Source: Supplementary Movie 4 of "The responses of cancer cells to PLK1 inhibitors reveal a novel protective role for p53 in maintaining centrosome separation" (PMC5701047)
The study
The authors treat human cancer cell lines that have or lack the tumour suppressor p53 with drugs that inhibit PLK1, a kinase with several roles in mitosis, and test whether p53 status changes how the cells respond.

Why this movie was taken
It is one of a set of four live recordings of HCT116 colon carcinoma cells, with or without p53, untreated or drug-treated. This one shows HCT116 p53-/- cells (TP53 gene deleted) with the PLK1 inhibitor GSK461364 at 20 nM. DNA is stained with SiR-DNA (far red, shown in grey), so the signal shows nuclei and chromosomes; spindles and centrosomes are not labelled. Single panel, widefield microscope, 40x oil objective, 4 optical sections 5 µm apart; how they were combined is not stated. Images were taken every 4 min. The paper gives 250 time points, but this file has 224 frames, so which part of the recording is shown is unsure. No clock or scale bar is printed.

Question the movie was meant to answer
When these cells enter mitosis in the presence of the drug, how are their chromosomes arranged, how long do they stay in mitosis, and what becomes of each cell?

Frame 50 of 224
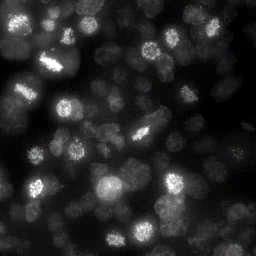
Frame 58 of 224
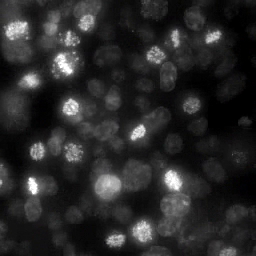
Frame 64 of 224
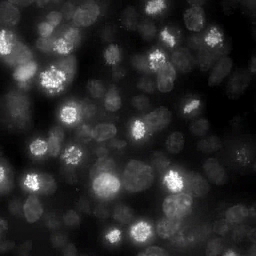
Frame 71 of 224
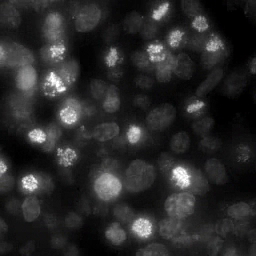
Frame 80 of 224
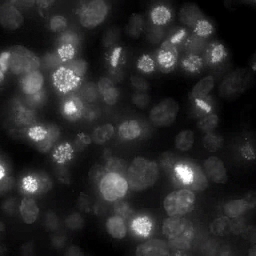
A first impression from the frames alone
Some cells stay ring- or rosette-shaped for about 9-12 h and never show a bar, while neighbours swap bars and rosettes. Seen: one cell is a ring or rosette in every sampled sheet from frame 45 to 224 (about 12 h at 4 min per frame). Its lower neighbour does the same from about frame 90. Nearby arrested cells repeatedly show narrow bars. Known: a bipolar plate looks round only when seen along its axis, and strong PLK1 inhibition commonly gives monopolar spindles with chromosome rings. Inference: the 20 nM dose may split the population into cells with intact rotating bipolar spindles and a minority that never became bipolar. This corrects the summary, which rested its doubt about monopolarity on the disc that had earlier been a bar. It may also be the longest arrest in the field, longer than the largest cell's.

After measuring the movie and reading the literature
Two drug-arrested cells never form a plate
Under a PLK1-blocking drug, 2 of 2 cells named by the first reader enter division and keep their chromosomes in a round ring or ball for 9 to 12 hours without once lining them up, which fits the one-poled arrest the paper reports in fixed cells, although no spindle is labelled in the movie.

What cannot be tested comes first: the movie has no spindle or centrosome label, so nothing here shows how many poles these cells have, and a test based on rotation is inconclusive.

The observation itself is real in 2 of 2 named cells. I followed both through every frame. The first loses its nuclear outline around frames 39-40 and is a ring or rosette in all 184 frames from 41 to the end, about 12.3 h at 4 min per frame. Its lower neighbour appears at 83-85 and is round for all 140 remaining frames, about 9.3 h. Their greatest elongations are 1.52 and 1.31; the same measure readily finds bars in other cells, in 36-54% of frames for four of them.

How unusual is this? Among 16 hand-picked tracks, three, including these two, have no bar-like frame. Against the few steadily turning plates, such long bar-free runs look unlikely (0.005 and 0.017). But other cells that show at least one bar-like frame also stay round for 65-170 frames, and when all twelve are used the chances rise to 0.19 and 0.29. An automatic count found 7 of 27 long tracks without a bar, but gives similar shares in the other movies because it also collects ordinary nuclei, so it adds little.

The best reading, about 70%, is the classic PLK1-inhibitor arrest with chromosomes around unseparated centrosomes. The support comes mainly from the paper: rosettes with close-paired centrosome dots in the same line at the same dose, and over 60% of such mitotic cells with unseparated centrosomes at 8 h. An anchored end-on plate, or a cell that never gathers its chromosomes, remains possible.

Two parts of the first reader's account need care. The cell is not the longest arrest, since at least two others span frames 24-224. A fixed split is too simple: E and N start with clear bars and later stay mostly round, much like the collapse reported with another PLK1 inhibitor (PMC6599003). An untreated p53-null cell does this too, so the change need not be due to the drug. The suggested minority fits 3 of 16 but those cells were not chosen at random.

In the drug-treated p53-positive movie, one of four tracked objects was a shorter rosette; the untreated cells I tracked or sampled did not resemble the two focal cells.

The finding is sound but ordinary. The paper states the ring, the failure to reach metaphase, delays up to nearly 900 min and the mixed centrosome state. Per-cell timing is the only addition.

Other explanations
(1) A bipolar plate lying flat and seen end-on throughout: about 13%. For: flat plates look round; orientation can be anchored; free rotation is not excluded when all bar-showing cells are used (0.19 and 0.29). Against: separate spots, continuous rearrangement, and no tilt above AR 1.52 or 1.31.
(2) A two-poled or many-poled cell that never gathers its chromosomes, or early scattering: about 15%. For: E and N show clear bars then become round and mostly stay so; BI2536 produces polo-like figures after plate collapse (PMC6599003); an untreated movie-2 cell also goes from bar to round. Against for A and B: no bar precedes the rosette at 4 min sampling.
(3) Tracking swap, splice or focus artefact: about 2%. Against: continuous montages and no repeated frames.

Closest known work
PMC5701047 (source, opened): same line, drug, dose and explanation; does not follow ring persistence per cell in what was read. PMC6599003 (passages opened) is the nearest other paper: SiR-DNA movies with BI2536, where nearly 80% of RPE1 cells align and then collapse to a 'Fig-8' or polo-like pattern and HeLa align poorly; same bar-to-round conversion, different line and drug. PMC3149067 (passages opened): long metaphase arrest gives scattering and spindle rotation without PLK1 inhibition. PMC3154949 and PMC7803464: search text only. Left as new: only per-cell timing of rosettes in this line at 20 nM.

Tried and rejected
My earlier statement that round figures are 'not a minority' is withdrawn as a claim about cells: the snapshot census (round share 38% at frame 20, dip to 61% at 152-164, 86-91% at 212-224) counts end-on plates as round. My earlier statement that bar-showing cells never stay round beyond 48 frames was true only of the cells chosen for it and is withdrawn. 'Longest arrest in the field' is rejected. Texture as a clean separator is rejected. The automatic never-bar census is rejected as a specific test. Some automatic tracks jumped between objects, so spans were chosen from strips; round runs in R and in late E may include overlaps with neighbours.

